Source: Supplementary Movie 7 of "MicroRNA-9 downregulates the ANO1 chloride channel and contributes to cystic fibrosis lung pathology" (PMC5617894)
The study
The authors work on cystic fibrosis airway cells and on ANO1, a calcium-activated chloride channel. They test a target site blocker (ANO1 TSB), a modified oligonucleotide designed to bind the ANO1 3′UTR at the site for the microRNA miR-9, and compare it with a control oligonucleotide (TSB control).

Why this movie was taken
It is the ANO1 TSB half of a pair used to study mucus dynamics; the TSB control is a separate movie. The cells are primary human bronchial epithelial cells from cystic fibrosis patients (CFTR F508del/F508del), fully differentiated at an air–liquid interface. Cultures were washed in medium for 30 min, then 1 µm yellow-green fluorescent beads in medium were added to the apical face. The beads are the only stated fluorescent marker; the frames are greyscale, one panel, with no printed clock or scale bar. 63× objective, filmed at 250 frames per second (the methods instead say one image every 3 ms); the file's playback speed relative to real time is not stated. The methods place the assay 30 days after transfection.

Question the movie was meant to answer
How, if at all, do beads move over the surface of cultures treated with ANO1 TSB?

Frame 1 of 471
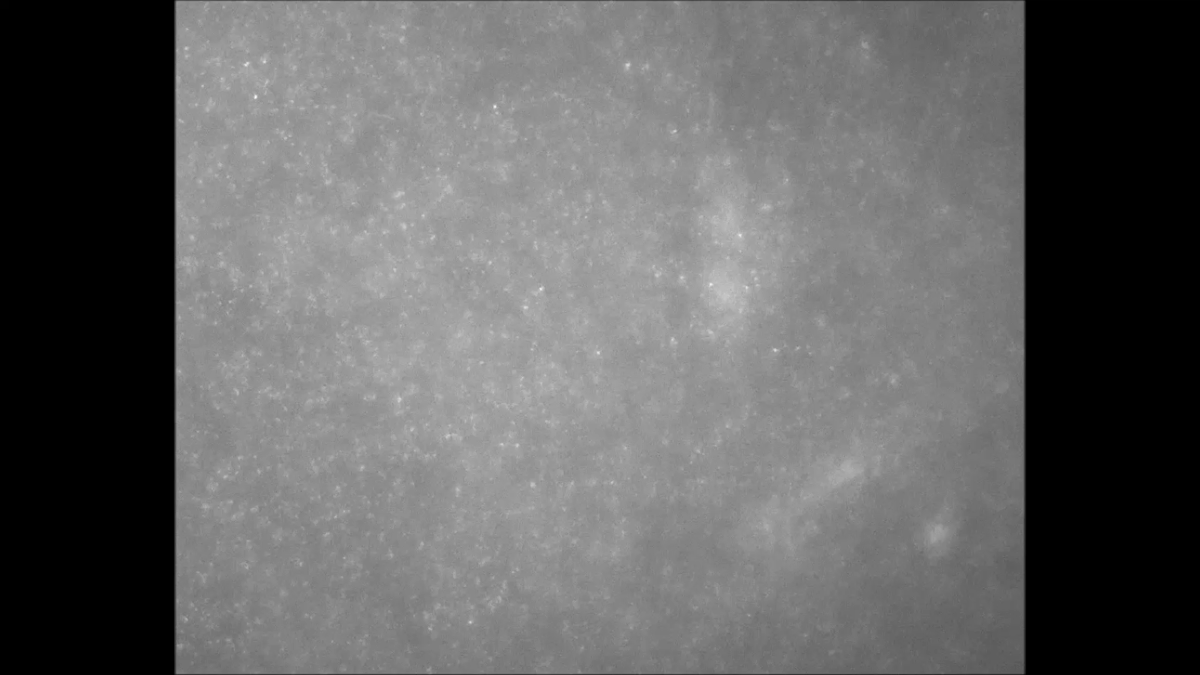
A cystic fibrosis airway epithelium should be clearing its surface here: ciliated cells beat within a thin watery layer and push along the mucus that secretory cells release above it. In healthy airways, CFTR supplies much of the chloride, and water follows by osmosis, keeping that layer deep enough for cilia to beat and mucus loose enough to move. With F508del on both alleles, little CFTR reaches the apical membrane, so the layer tends to thin and the mucus to thicken and stick. ANO1 is an alternative chloride exit, opened by calcium. The blocker is designed to cover the miR-9 site on ANO1 mRNA and so relieve repression; whether that yields enough secretion to restore transport is what the beads probe.

The epithelium and its cilia are unlabelled, so bead movement must report on them indirectly. At the start, many fine puncta, probably beads singly or in small groups, are scattered over the surface, sharper and denser on one side. Larger diffuse patches elsewhere are perhaps beads out of focus or held in mucus, suggesting that the surface fluid or mucus is uneven in depth. A single frame cannot show whether beads are carried, jostled or stuck, and the preceding wash and added medium also hydrate the surface.

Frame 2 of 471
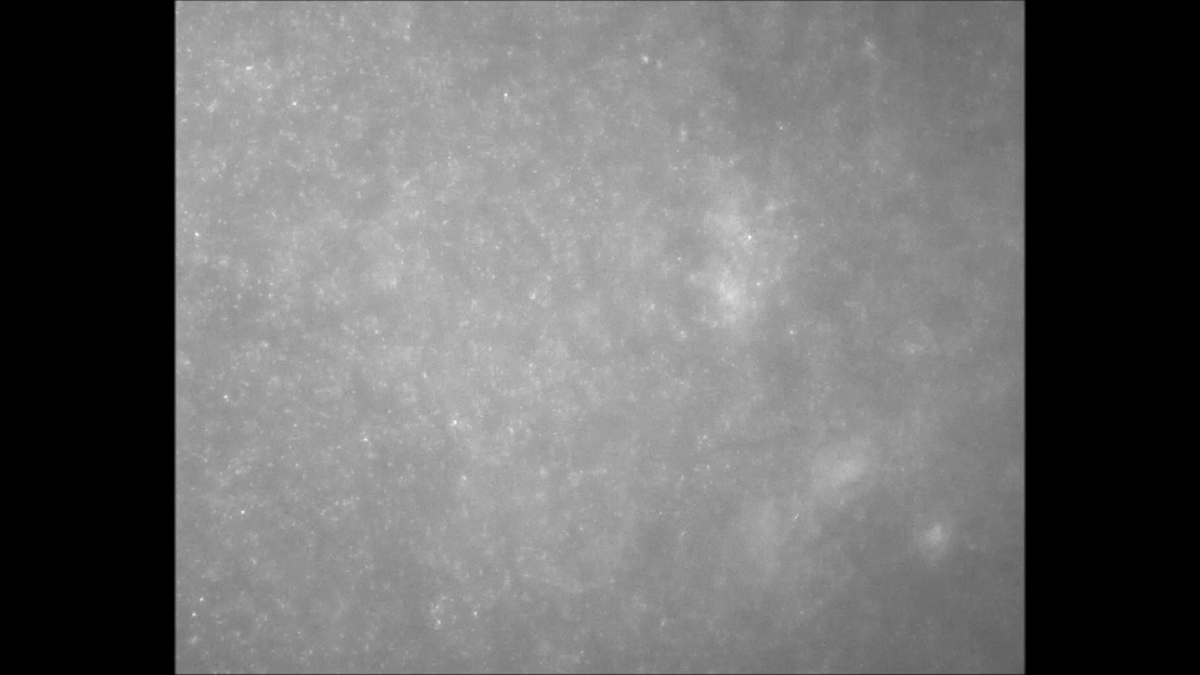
The layer carrying the fine puncta is moving over the epithelium, while something beneath or within it stays put. Many puncta, probably beads, no longer match their previous positions one by one, but taken region by region the fine pattern across the bead-rich side has shifted together, obliquely toward one end of the field and the bead-sparse side. The broad diffuse patches keep their places, although the elongated one has become rounder. This argues against whole-field drift and suggests that the patches are mucus-held bead clumps or features of the cell layer.

Beating cilia are the likeliest driver, pushing beads directly or stirring the fluid around them. If these frames are only 3–4 ms apart, Brownian motion would move a 1 µm bead too little to shift the pattern, and in no shared direction. One step cannot tell sustained transport from one phase of a back-and-forth stroke, though, and flow in the added medium could also move beads. Any effect of the blocker remains unresolved.

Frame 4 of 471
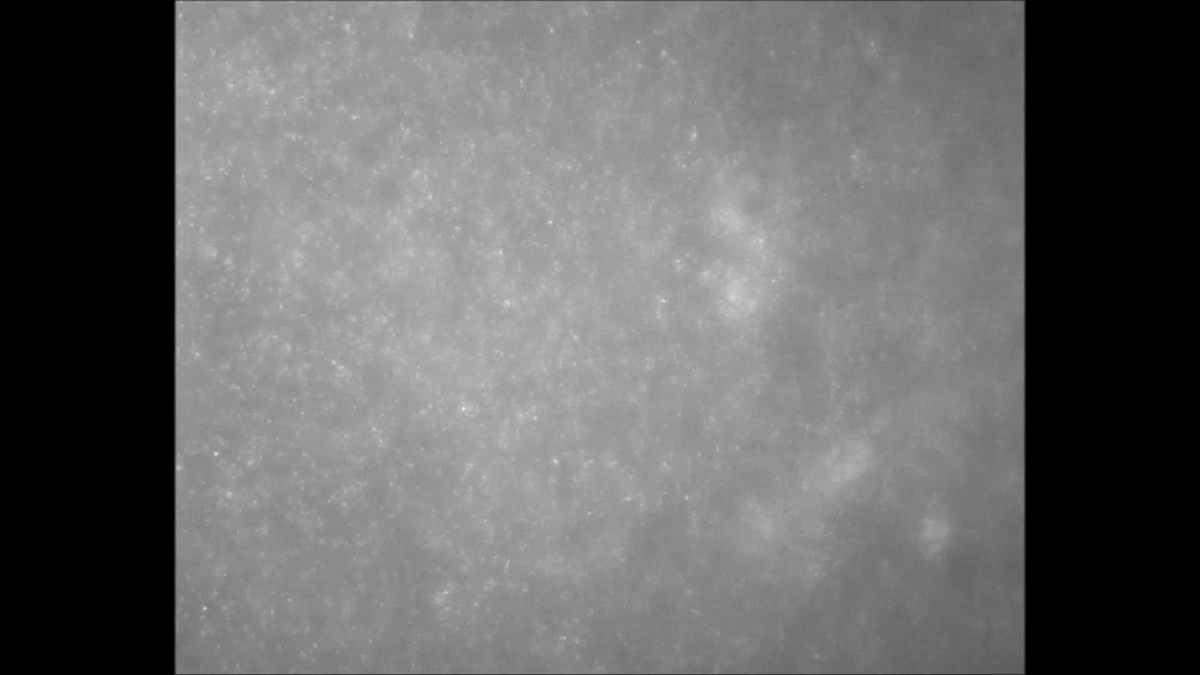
The beads on this epithelium are displaced again in one step, while the larger masses hold their ground and deform. Single puncta are hard to match, including the bright point on the large central patch, but the fine pattern shifts by about the same amount and in the same oblique direction as before. A second like step makes directed flow likelier than random jostling or a stroke and its return.

The central patch now looks more clearly two-lobed, and the elongated patch has regained its stretched form after looking rounder. That partial return would fit soft, anchored mucus being tugged by beating cilia and recoiling elastically, but a focus change or passing beads could look similar.

Frame 3 repeats frame 2, so file frames are not the camera's own intervals, and my 3–4 ms spacing is unreliable. Active transport by cilia remains likely, although flow in the added medium would also be directional.

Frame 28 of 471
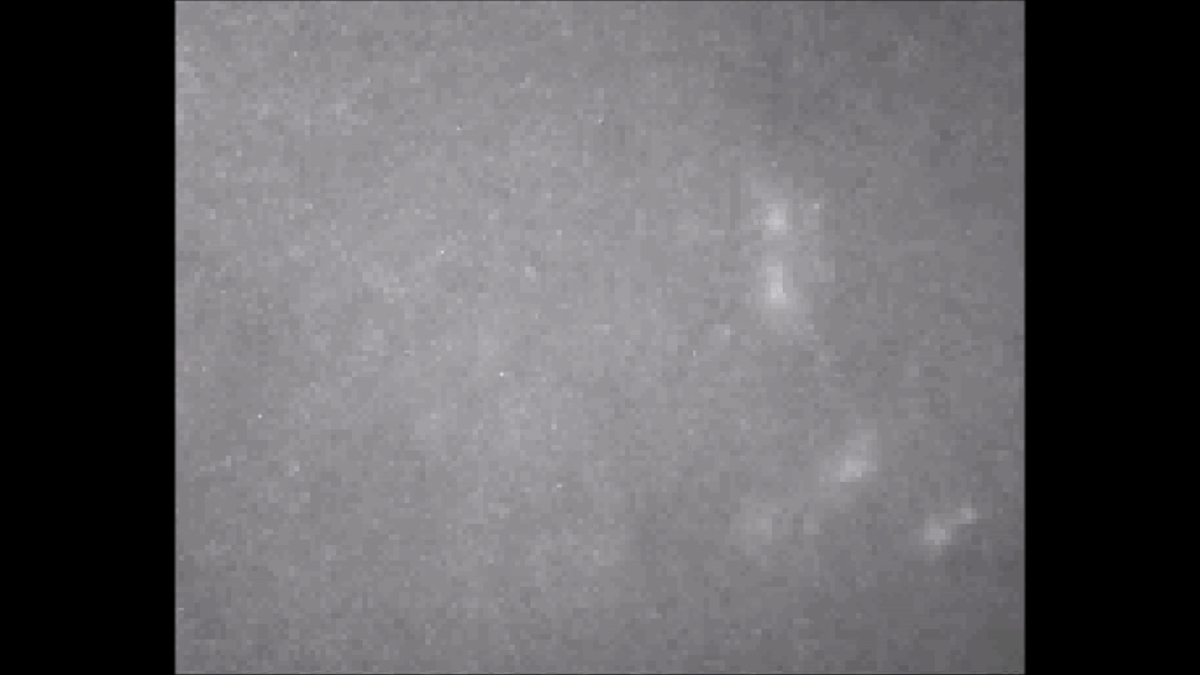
The mucus or bead layer over this epithelium now shows slow, directed movement of a large mass as well as rapid bead displacement. The central two-lobed mass has crept steadily toward the side where beads were sparse, its lobes becoming compact and better separated, while the elongated mass and its small neighbour have barely moved. I earlier called all these masses anchored; this one is not, and its one-way creep doesn't fit simple elastic recoil. Cilia probably drag it locally while stickier mucus or cell attachments hold the others.

Late in the interval, one bright clump can be followed through three successive images. It enters at the margin below the small mass, reaches that mass's edge in one long step, then slips past it in a step about half to two-thirds as long. Material close by can therefore move many times faster than the creeping mass without freeing its held neighbour.

Most fine beads fade while the image becomes coarsely compressed, and the few remaining points seem to stand still for the same reason, so this is no evidence of clearance.

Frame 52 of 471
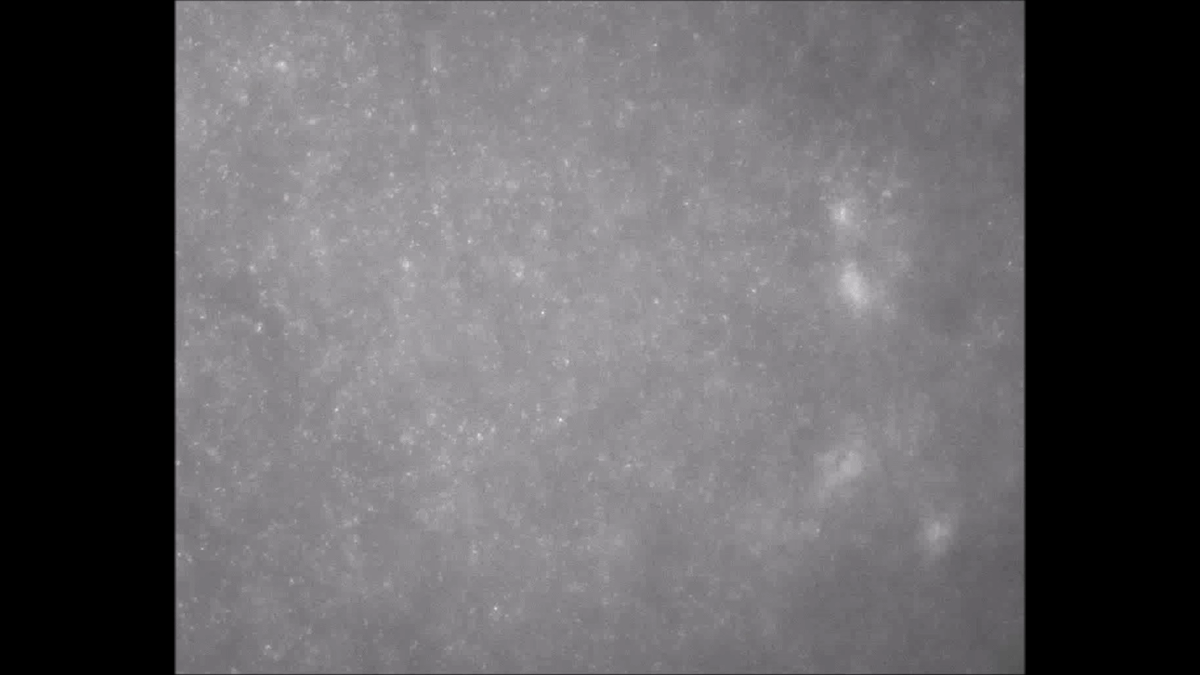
This epithelium is moving some surface material in one direction while other material stays held. The two-lobed mass continues its steady creep, and a bright point beside its upper lobe keeps nearly the same spacing, so the group probably travels as one cohesive mucus raft carrying trapped beads. Its lower lobe changes shape on the way, as a soft gel might under uneven pushing by cilia below, although slight changes in focus would look similar.

The bright clump beside the small mass has slid past it and out of view along an oblique path toward the same side, covering ground quickly at first, then more slowly. The small and elongated masses stay close to their starting places, so attachment or mucus stickiness probably varies locally.

Fine beads reappear across the field as image detail returns, so their earlier loss was probably mostly compression, not clearance. Directed transport is now clearer for the larger aggregates, but this movie alone cannot credit it to ANO1.

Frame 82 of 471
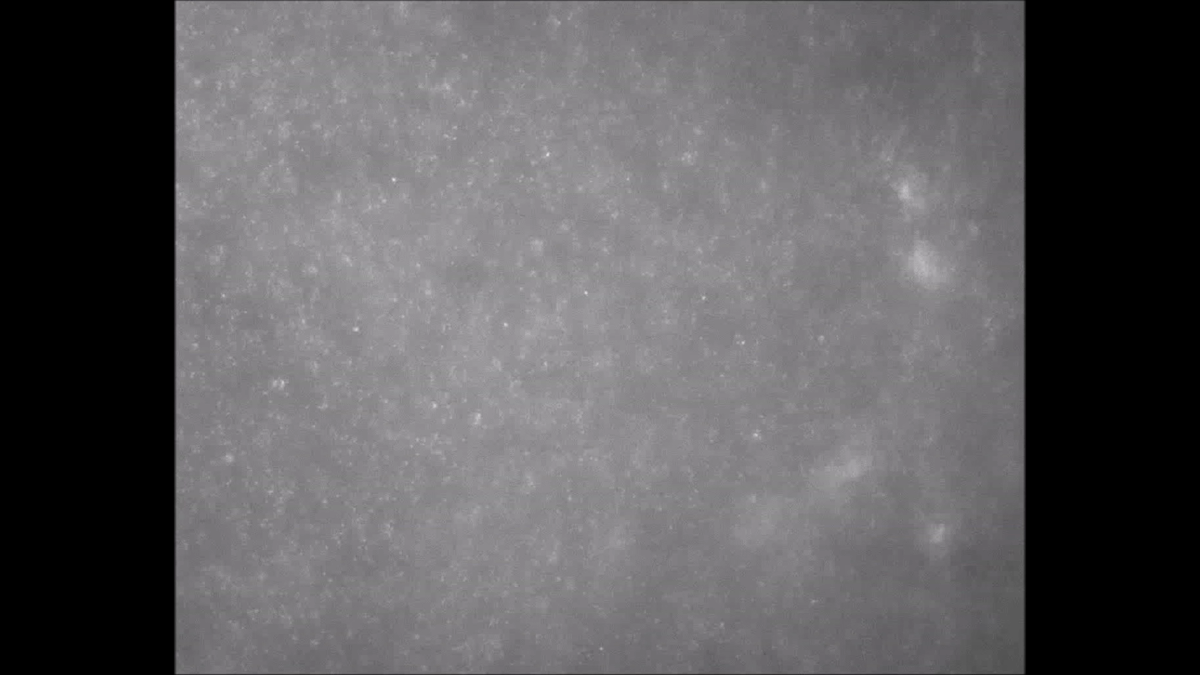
The mucus raft keeps riding over the epithelium the same way, at a similar though slightly slower overall pace. Its two lobes hold nearly the same spacing but tilt slightly, with the lower one getting ahead, so the gel probably stays cohesive while the push beneath it is a little uneven. Its steps from image to image stay small and of one sign, so there is no sign yet of gripping and releasing.

The elongated mass stays put but repeatedly shifts between compact and stretched forms, ending stretched, while the small mass hardly moves. Together with the similar change seen at the start, this repetition makes active local beating under tethered material more likely than one passive recoil, though focus changes remain possible and this sampling gives no beat frequency.

The fine beads can seldom be matched singly, but their pattern flows steadily along a shared oblique path across the bead-rich side. Around the raft they move only about as fast as the raft itself, so its gel probably reaches well beyond the two bright lobes. Coordinated ciliary drag and flow in the added medium both remain possible causes.

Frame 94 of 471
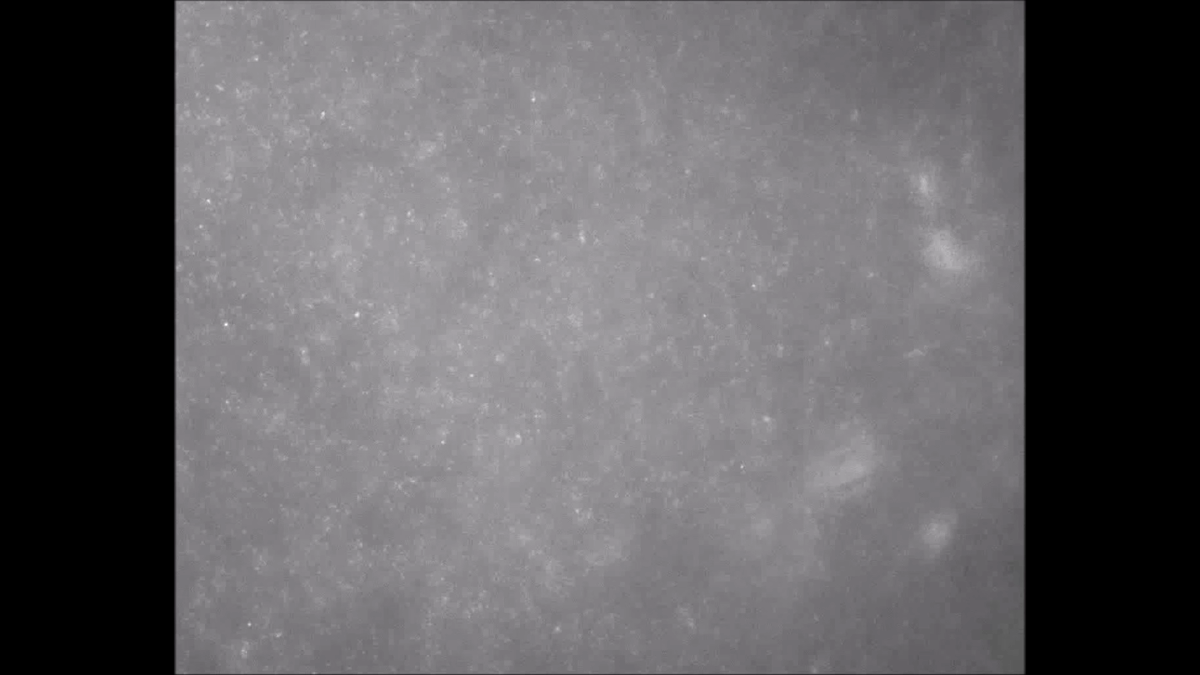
Fluid over this epithelium carries fine beads along as well as the mucus raft, and some can now be followed singly. Several likely bead matches beside the tethered elongated mass step in similar, nearly straight paths toward the raft's end of the field, and a looser bead cluster on the bead-rich side shifts obliquely the same way. These agree with the shared flow of the fine pattern.

The raft keeps its two lobes together but advances several times more slowly than the best-matched beads beside the elongated mass, and at an angle to them, more toward the bead-sparse side. Beads next to the raft are slow too, so they are probably caught in its gel or in fluid it holds back. Free beads elsewhere probably ride in thinner fluid, while the gel drags against cilia or sticky mucus and follows local ciliary beating. Flow in the added medium could also carry the beads.

The raft's steps are becoming shorter, as if its grip on the surface were growing. The elongated and small masses still deform in place, indicating local retention.

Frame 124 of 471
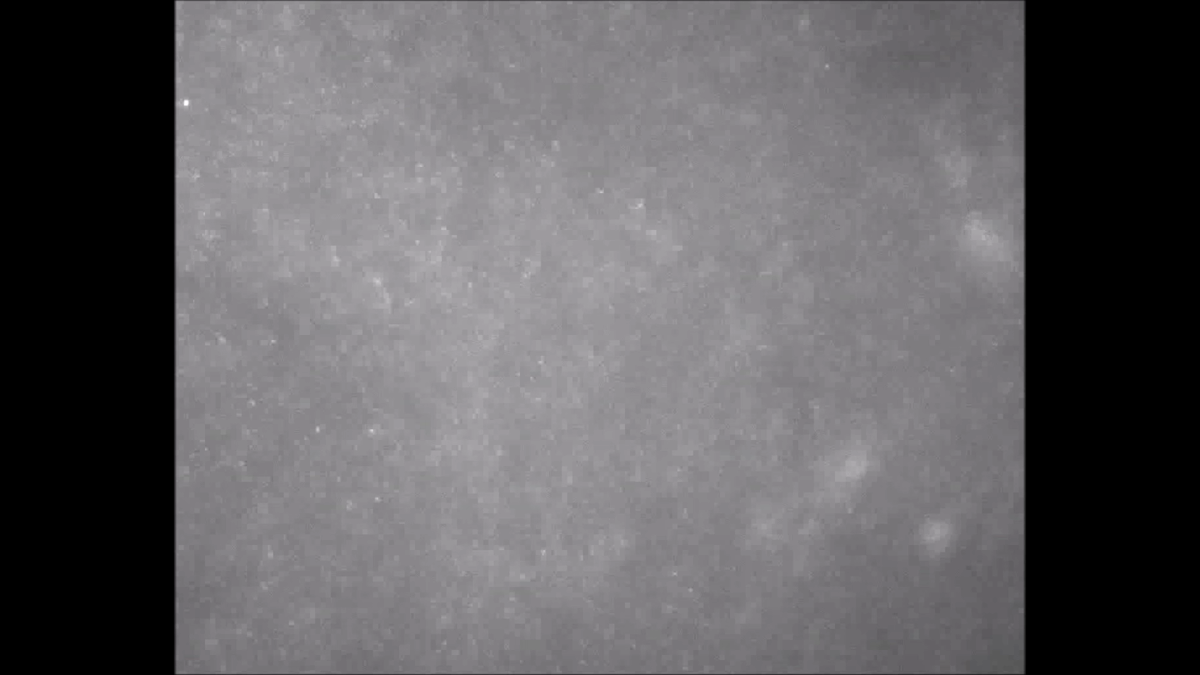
Surface transport continues, but the mucus raft now advances in phases. Both lobes move toward the bead-sparse side, stop and even slip back very slightly through five successive image changes, then resume with steps longer than those before the stop. Fine beads beside and upstream of the raft keep flowing meanwhile, and the tethered elongated mass keeps changing shape, so neither repeated images nor a loss of drive explains the stall. Mucus catching on the surface and letting go fits better; in pig airways, gland mucus bundles also move intermittently, probably by attaching and detaching (PMC8620232). The lobes stay linked but blur, perhaps as the gel stretches or changes height.

The elongated mass ends with a compact bright tip and a fainter trailing part, while the small mass keeps its position, so retention remains local. A bright particle appears beside the elongated mass, takes one long oblique step beyond it and is gone, so quick passage beside held mucus continues. The weaker fine-bead pattern at the end coincides with compression and doesn't show clearance.

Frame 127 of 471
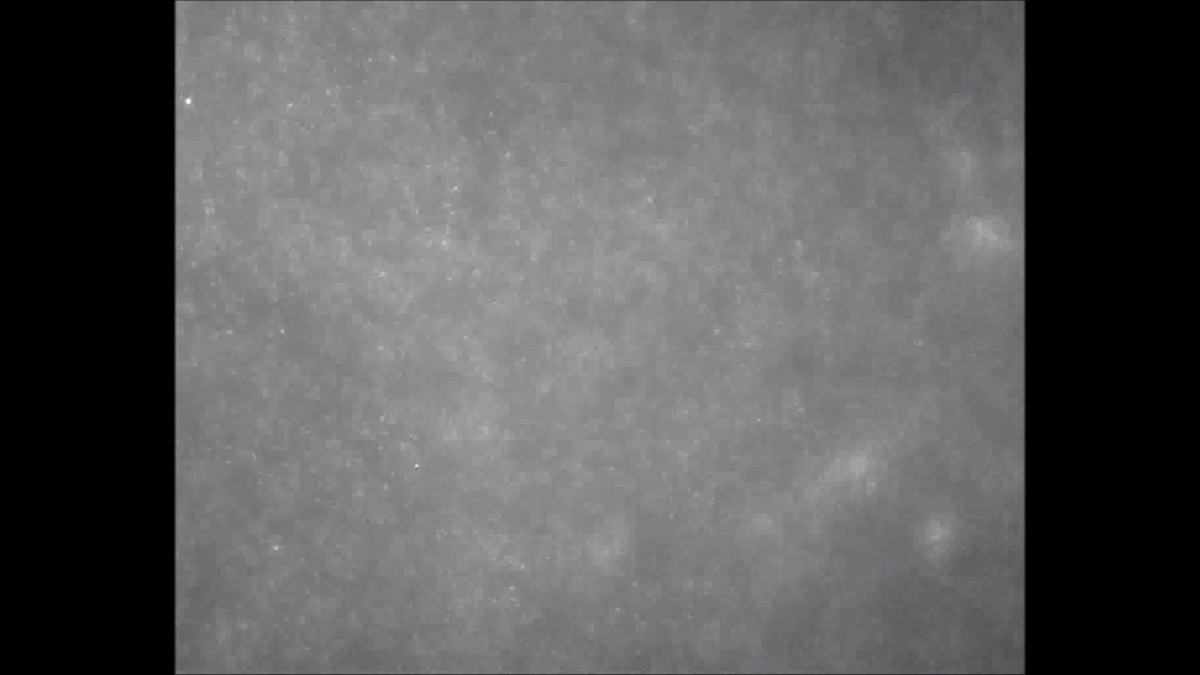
The fluid carrying the fine beads keeps moving, and the mucus raft takes one more step of ordinary size, so its stall is over. Most fine puncta lose any sure counterpart, but a pair on the bead-rich side keeps its spacing and shifts obliquely toward the raft's end of the field. That fits the direction I noted for other beads, and a shared mucus strand or smooth local flow could carry the two together.

The raft's upper lobe nudges toward the bead-sparse side while its lower lobe broadens, perhaps because soft gel is being deformed by cilia or has changed height. The elongated mass stretches again from its compact tip, while the small mass stays put, so tethered mucus is still being worked without release. A very bright bead that came in at the bead-rich margin moves only slightly, in keeping with the slow flow of beads around it. Retention and flow thus coexist across this surface.

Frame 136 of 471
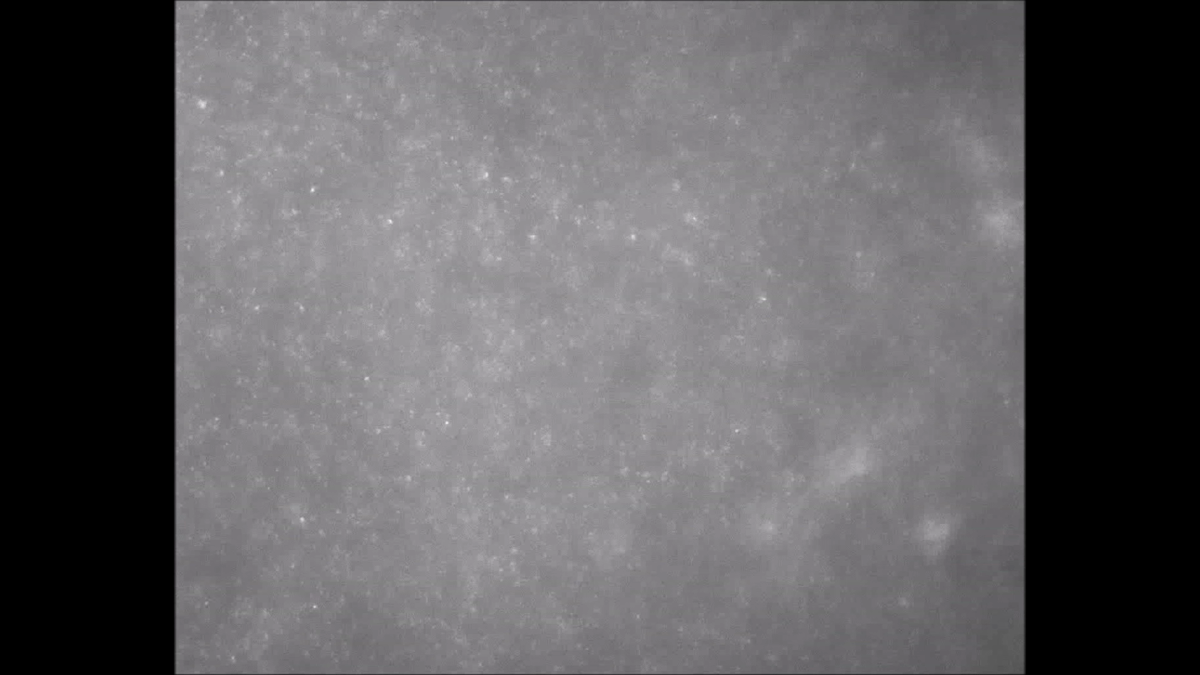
The fluid over this epithelium keeps carrying beads, and the mucus raft goes on advancing. A bright bead on the bead-rich side can probably be followed through each change of image. It makes similar steps obliquely toward the raft's end of the field, and a second likely match drifts the same general way. Such regular motion fits sustained directional flow better than local jostling, with ciliary beating the probable drive, though residual flow in the added medium could contribute.

The raft moves on the same side-to-side heading but covers less than half as much ground, consistent with cohesive gel dragging on the surface. Its lobes end dimmer and more diffuse, perhaps because it changed height. The very bright edge bead creeps steadily toward the bead-sparse side at a raft-like pace, so it may be riding in slow mucus.

The elongated mass compacts, stretches and ends with a distinct patch behind it, while the small mass keeps its place, so local retention persists. More visible puncta accompany better image detail, not bead arrival.

